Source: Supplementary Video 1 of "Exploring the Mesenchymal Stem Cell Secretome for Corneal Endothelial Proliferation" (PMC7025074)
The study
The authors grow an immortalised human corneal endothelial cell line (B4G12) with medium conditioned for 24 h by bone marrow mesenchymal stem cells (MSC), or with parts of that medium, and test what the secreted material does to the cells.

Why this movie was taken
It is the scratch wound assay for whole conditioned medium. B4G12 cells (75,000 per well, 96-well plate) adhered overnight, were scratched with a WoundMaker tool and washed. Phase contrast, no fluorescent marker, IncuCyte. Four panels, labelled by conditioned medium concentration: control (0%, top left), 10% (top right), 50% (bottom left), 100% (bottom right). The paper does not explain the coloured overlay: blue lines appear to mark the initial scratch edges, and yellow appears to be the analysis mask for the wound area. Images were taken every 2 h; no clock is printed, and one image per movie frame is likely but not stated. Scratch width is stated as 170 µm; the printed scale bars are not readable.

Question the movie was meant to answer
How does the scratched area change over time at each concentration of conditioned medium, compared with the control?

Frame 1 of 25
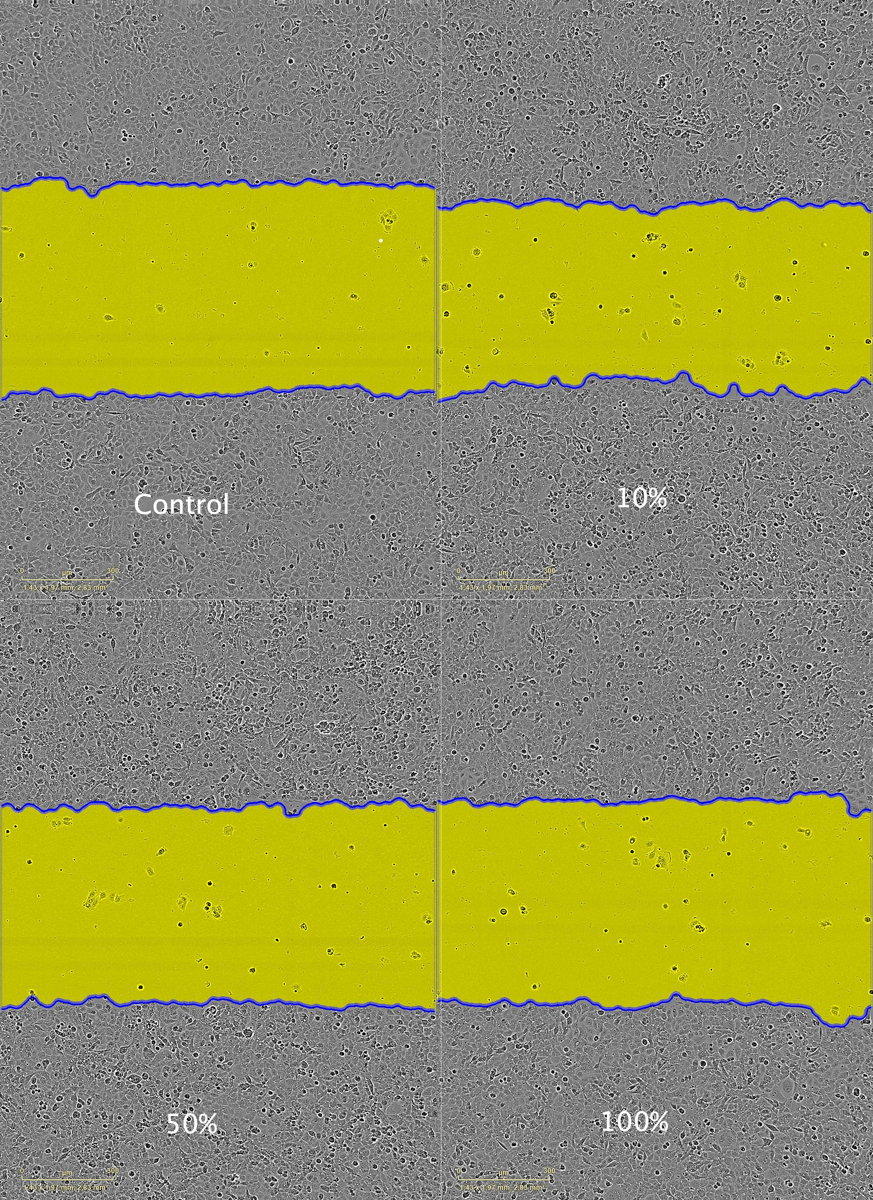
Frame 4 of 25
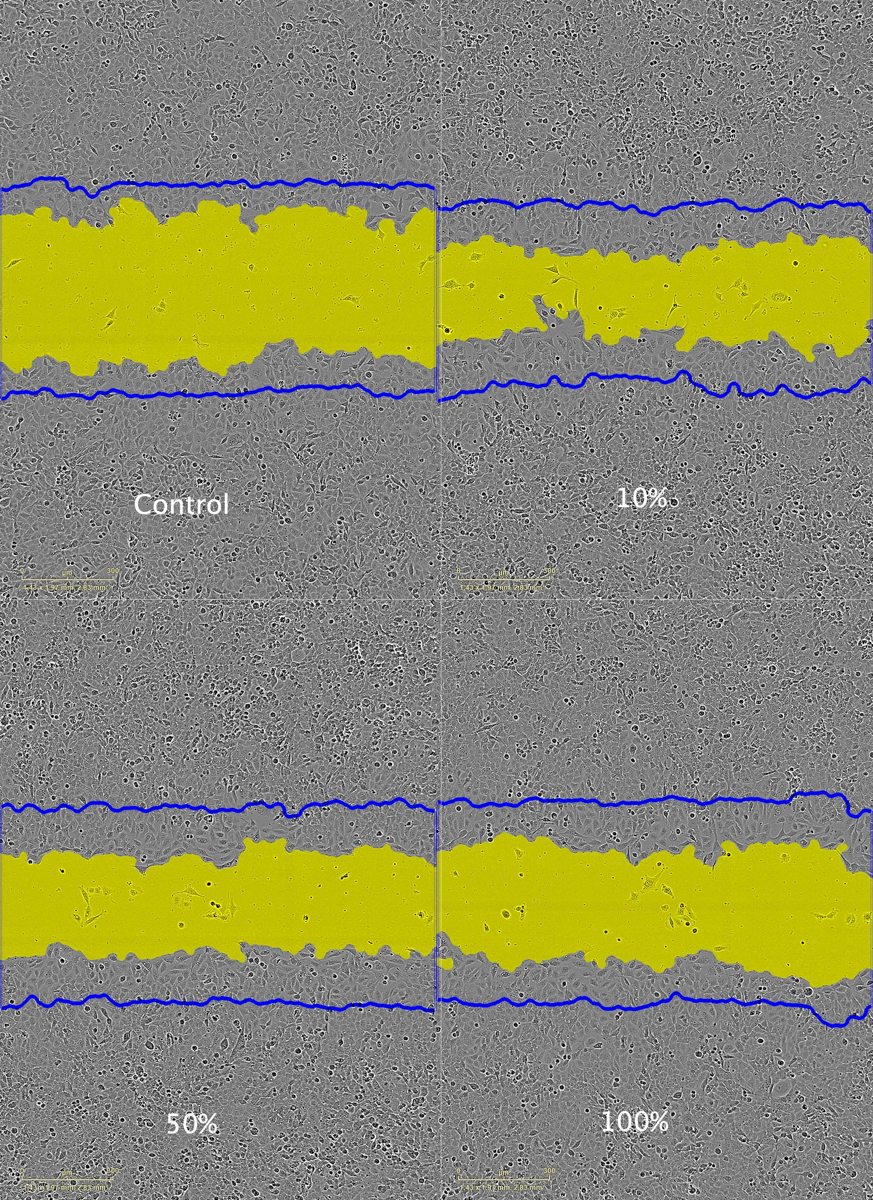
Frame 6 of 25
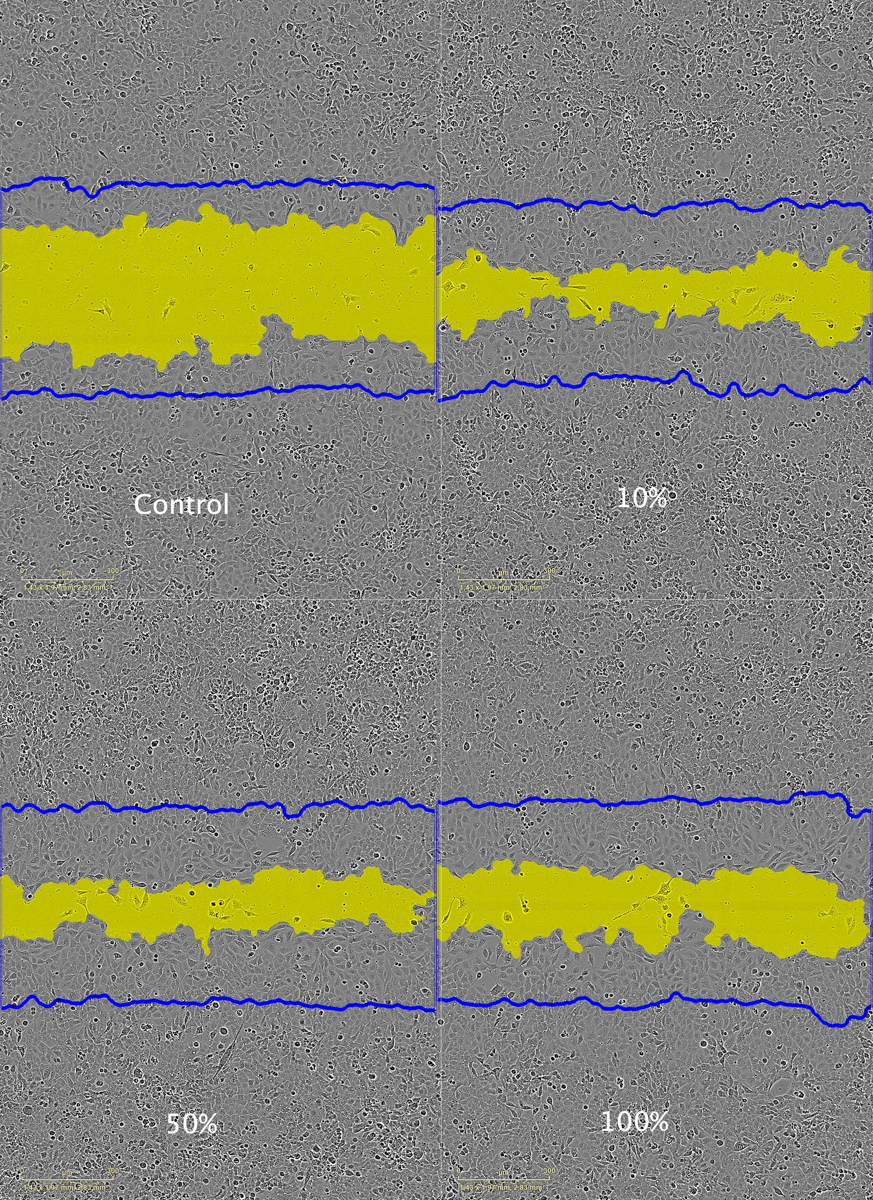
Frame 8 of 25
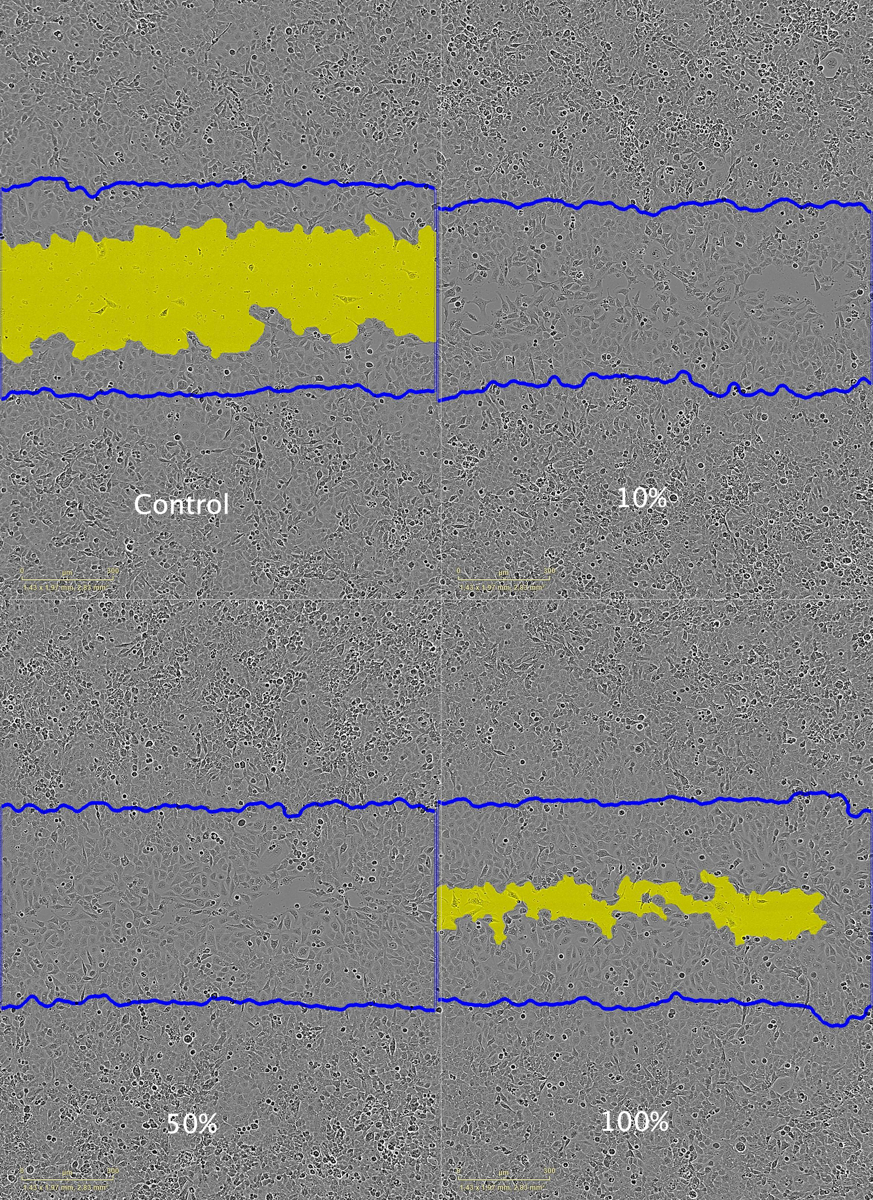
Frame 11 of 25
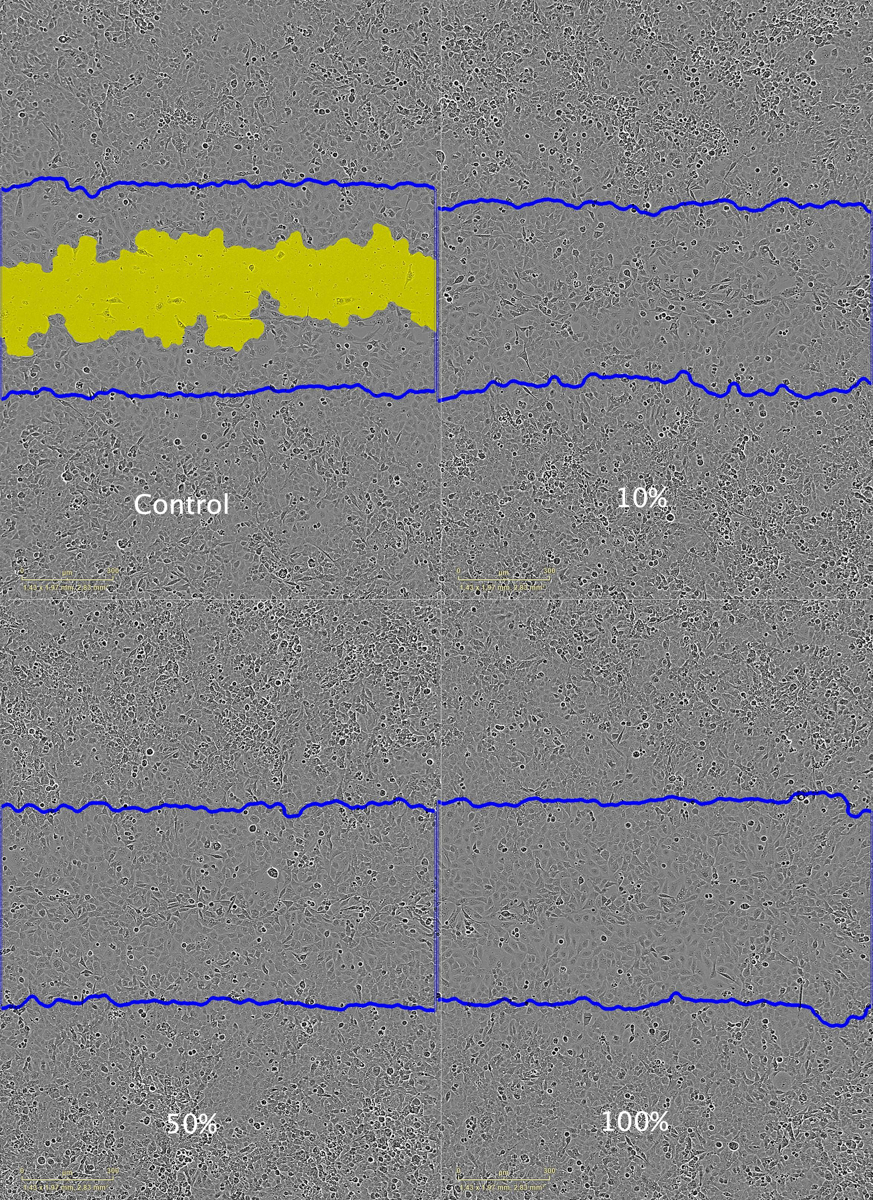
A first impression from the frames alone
Conditioned-medium dose may set how long the fast phase lasts rather than its initial speed. Seen in mask measurements recorded in the notes: 10% narrowed quickly at first (about half its gap gone by frame 4) and then slowed in nearly the same proportion as the control, whereas 50% and 100% kept narrowing fast through frame 6. The 10% well started narrowest but sealed last of the three. Inference: a low dose may start the response but be used up or degraded, while higher doses sustain it. A comparison of closure endpoints alone would hide this. One well per dose, surviving cells and mask errors are serious alternatives.

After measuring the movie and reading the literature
Low-dose slowdown is largely matched at full dose
One wounded well given 10% stem-cell-conditioned medium closed quickly and then slowed, but the well given 100% slowed about as much once its gap was equally narrow, so one well per dose gives little sign that the low dose runs out, although the 50% well did slow less.

The tests that would settle this idea, replicate single-well curves and refreshing the 10% medium, cannot be run from the movie, which holds one well per dose. What follows therefore judges how much the movie and the published averages support it.

Wounded sheets of human corneal endothelial cells close much faster in stem-cell-conditioned medium than in control. The first reader proposed that 10% medium starts this fast phase and fades, while 50% and 100% sustain it. The numbers behind that are real: speed over frames 4-6 was 0.63 of the earlier speed at 10%, close to control (0.60) and below 50% (0.80) and 100% (0.89). But 10% did not seal last. The masks vanish at frames 7 (50%), 8 (10%) and 9 (100%), and texture, which is independent of the mask's abrupt drop-out, leaves the largest gap at 100%.

All three dosed wells slow as their gaps narrow, and 10% began narrowest. Over the same gap widths, the late-to-early speed ratio is 0.67 at 10%, 0.69 at 100% and 0.85 at 50%. Narrowness matters independently of time: within single frames, narrower stretches closed more slowly in 6 of 6 intervals with mean gap below 88 px, though most of these correlations are weak. So 10% does not fade faster than 100% by the mask.

Some measurements go the other way. At matched width 10% is slower than 50% (18.5 vs 25.0 px per frame between 90 and 50 px), and by texture it is the fastest dose early and the slowest late. Gap width is thus not the whole story, and well-to-well scatter is my inference for the rest. The doses do not fall in order, since 50% does best and 100% resembles 10%.

The paper's quadruplicate averages (Fig 2b) show the three dose curves overlapping to about 12 h, past the 8-10 h of the slowest 10% step if frames are 2 h apart; 10% then lies slightly lower. A small late deficit is possible; an early fade is not supported. In Fig 2a the 10% well is clear at 16 h before the other two. The cause is untested, and serum varies with dose.

A separate contrast remains: 1 control well lost speed while its gap was wide, and 3 of 3 dosed wells did not. It is visible in Fig 2b. My verdict is a stage-of-closure effect plus scatter, about 65%; dose-limited duration, about 12%.

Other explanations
1. Low dose is used up and high doses sustain the response. For: 0.63 vs 0.80 and 0.89; texture 0.50 vs 0.77 and 0.85 and slowest late; Fig 2b 10% slightly lowest from about 12 h and at plateau (about 92-94% vs 96%, by eye). Against: 100% matches 10% on the width-matched mask ratio; order of doses is not monotonic (50% best); Fig 2b dose curves overlap within error bars to about 12 h, beyond the 8-10 h interval of the slowest step if one frame is 2 h. Untested: no refresh or transfer of medium. About 0.12.
2. Saturated dose response with a small late shortfall at 10%. For: Fig 2b; near-equal early speeds. Compatible with the best explanation as the dose statement.
3. Serum or basal medium. Conditioned medium is DMEM with 10% exosome-depleted FBS; B4G12 growth medium is Human Endothelial SFM plus bFGF; no unconditioned-DMEM/FBS scratch control is described. Fig 1 co-cultures were significant in FBS media but not in endothelial medium. Bears on what the active agent is, not on the 10% slowing itself.
4. Surviving cells in the gap: 47 objects at 10%, 37 at 50%, 39 at 100%, 20 in control. May speed the early 10% closure; not tested.
5. Mask errors: true for the final drop; cannot explain frames 4-6, because texture also slows.

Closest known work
Nearest: PMC7025074 (opened), the source: same assay, plots the time courses, no comment on phases. PMC7215860 (opened, matched passages): fibroblast conditioned medium on keratinocytes; wound healing rate rises with concentration to an optimum and then declines; same kind of non-monotonic dose response, but different cells and overall rates, not phase duration. PMC10514857 (opened, matched passages): scratch width is a major factor in closure rate, narrower scratches close sooner; related confound, but not speed against remaining gap. PMC5445363, PMC7834816, PMC8230597 (search openings only, not opened): MSC products on corneal cells. Left as new: nothing secure; only an untested late difference between single wells.

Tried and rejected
Not possible: medium refresh, medium transfer, single replicate wells; Fig 2b was read by eye because figure files are not in the sandbox. Drift and duplicate frames: rejected. Mask failure as sole cause: rejected for frames 4-6, accepted for the final drop. One stalled front: rejected, both 10% fronts slow (6.5 and 7.1 px at 5-to-6). Gap width as the full explanation: rejected, since 50% still differs at matched width and the control slows while wide. Positive control: the matched-width test puts control at least twofold slower than every dosed well.

